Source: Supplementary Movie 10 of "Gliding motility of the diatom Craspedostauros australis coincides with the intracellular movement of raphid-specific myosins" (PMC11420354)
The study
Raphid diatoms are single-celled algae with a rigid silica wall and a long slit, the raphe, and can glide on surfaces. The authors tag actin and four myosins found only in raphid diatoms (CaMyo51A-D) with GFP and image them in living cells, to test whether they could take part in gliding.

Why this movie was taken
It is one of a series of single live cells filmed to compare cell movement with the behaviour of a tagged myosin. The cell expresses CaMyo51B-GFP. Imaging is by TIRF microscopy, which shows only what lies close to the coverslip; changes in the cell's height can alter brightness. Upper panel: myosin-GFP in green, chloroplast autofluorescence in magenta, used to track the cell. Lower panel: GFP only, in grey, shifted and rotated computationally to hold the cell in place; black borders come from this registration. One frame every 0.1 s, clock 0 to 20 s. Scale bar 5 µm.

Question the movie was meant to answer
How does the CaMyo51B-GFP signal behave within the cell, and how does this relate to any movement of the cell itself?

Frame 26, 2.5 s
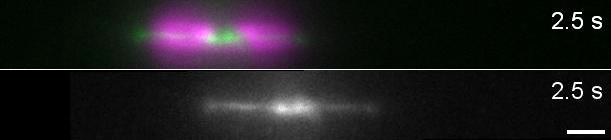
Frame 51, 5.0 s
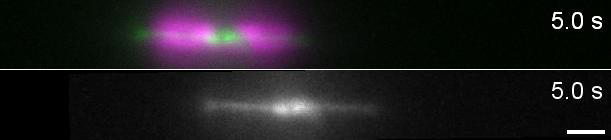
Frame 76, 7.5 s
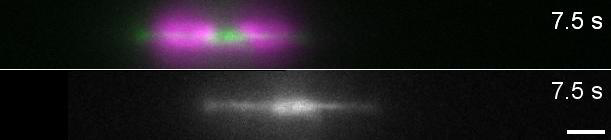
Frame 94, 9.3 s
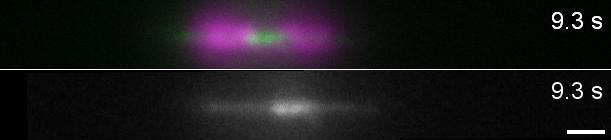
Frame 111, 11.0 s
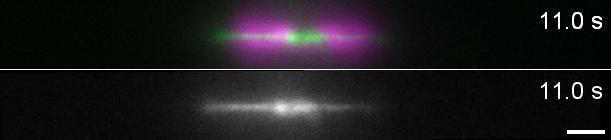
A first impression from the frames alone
CaMyo51B activity in the future leading arm precedes gliding, after opposite-directed activity in the other arm. The notes record weak centre-directed motor streaks in the brighter arm at about 5.1-5.8 s, then in the fainter arm from about 6 s. The fainter arm fills until the two arms nearly match at about 8.0 s (frame 81), and the cell then jumps toward that arm at 8.1-8.3 s. Motor movement in a nearly stationary cell cannot be a surface mark being passed over, so it is the best hint of cause here. Inference: direction may be set by which arm's motor engages harder, with about 2 s of loading before an adhesion yields. The streaks are near the noise and this is one start.

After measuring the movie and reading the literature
Myosin stirs in front arm before diatom glides
In the one start that was filmed, a tagged motor protein began to stream in the future front half of a diatom about two seconds before the cell shot forward and just after a tiny backward slip; the authors already note a head start, and whether that half sets the direction is untested.

The decisive test, many starts from rest with shuffled controls, cannot be run: the paper provides one CaMyo51B start. In that start (1 of 1) the motor does stir in the future front half before the cell glides. From about 6.1 s faint streaks run from the right tip to the centre, and the inner arm brightens 58% by 8.1 s while its outer part and the other arm stay flat. Direction beats shuffled frame order for frames 63-82 (p=0.01), though not for 67-82 alone, and one rest window also scores z=-2.5.

The cell is not still. It slips backward 0.21 um at about 6.0 s, creeps forward 0.63 um, then jumps at 8.1-8.3 s. The lead is thus 0.6-1 s before sustained creep and about 2 s before the jump. Earlier opposite streaks in the left arm sit at the noise limit, despite a faint line in Fig. 5a.

Motors taking up slack and then breaking the cell free fits best, but force, cause and release are untested. Height remains a rival. Chloroplast light stays flat, yet in this movie it also fails to follow the clear GFP dimming at high speed (r=0.01 against -0.48 and -0.61), so it cannot rule out a height change at the raphe. Flat off-raphe and outer-arm GFP, and moving streaks, argue against height as the whole story.

Other movies do not establish a rule. The CaMyo51A start shows no arm filling, as expected for a motor not tied to gliding. A CaMyo51B reversal and a CaMyo51C cell weakly show the leading arm turning before the trailing one, without a clear lead over first motion. During gliding, leading-arm brightness precedes speed in 3 of 4 movies raw, but after removing chloroplast and the other arm in only 1 of 3. I therefore put 'the arm sets direction' at about 20%.

The core is already in the source paper. The Fig. 5 legend attributes small motor-cell offsets to mechanical compliance, after a reviewer asked this very question. Tug-of-war between raphe arms is published there for CaMyo51C/D and later from contact imaging. What is left is narrow: which arm began, the backward slip, and a lead to takeoff that 2 s smoothing of the published curve understates. Unsmoothed tracking of many starts, with a separate height signal and myosin inhibition, would test it.

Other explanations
(1) Slip first: at 6.0 s a strand or an opposing arm lets go, the cell recoils 0.21 um and shifts sideways, and the streaks follow. Timing fits; 40% as trigger, compatible with the main account.
(2) Height, tilt or roll: about 25% as main cause of the brightening. For: GFP in both arms dims with speed in the main movie (r=-0.48 leading, -0.61 trailing) while chloroplast does not follow (r=0.01), so a flat chloroplast cannot exclude a height change at the raphe; the right arm shifted 1 px at frames 61-63. Against: outer right arm and off-raphe GFP flat, gradual rise after a one-step shift, directional streaks.
(3) Registration or display artefact: about 3%; creep is far slower than the streaks.
(4) Active tug-of-war with opposite left-arm streaming first: about 25%; at the noise limit.

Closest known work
Nearest: PMC11420354 (source, opened): same cell; motor-cell offset reported, compliance proposed, opposing halves for 51C/D, Harbich cited for opposing raphes stalling the cell. Left as new: which arm starts, the 0.21 um slip, and the unsmoothed lead of about 2 s. PMC13056149 (opened, passages; same species): switches from one- to two-raphe contact often accompany reversals, ascribed to tug-of-war setting a new direction; the passages read describe contact imaging, not myosin, and not starts from rest. PMC11962607 (opened, passages): glide/reverse/stop statistics, no motor imaging in them. PMC10547550 (abstract opening only). Bead work on jerky motion and elastic snapping known only through the source paper.

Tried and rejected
Chloroplast as a sufficient height control (rejected: it does not follow the GFP dimming at speed). Sideways shift out of the band as whole cause (wide band still +32%). Repeated frames. Arms matching at frame 81. Left-arm opposite streaks as fact. Movie 12 as proof of a lead over cell motion (unresolved). Arm brightness as a general predictor of speed: raw leads of 0.37-0.49 in 3 of 4 movies come with negative zero-lag correlation in all 4 and with similar 'following' peaks, so much is rhythmic dimming; 1 of 3 survives correction. Phase-correlation tracking of Movies 11 and 12 missed known gliding in Movie 11; both retracked. Whole-arm averages in a check dilute the inner-arm rise.

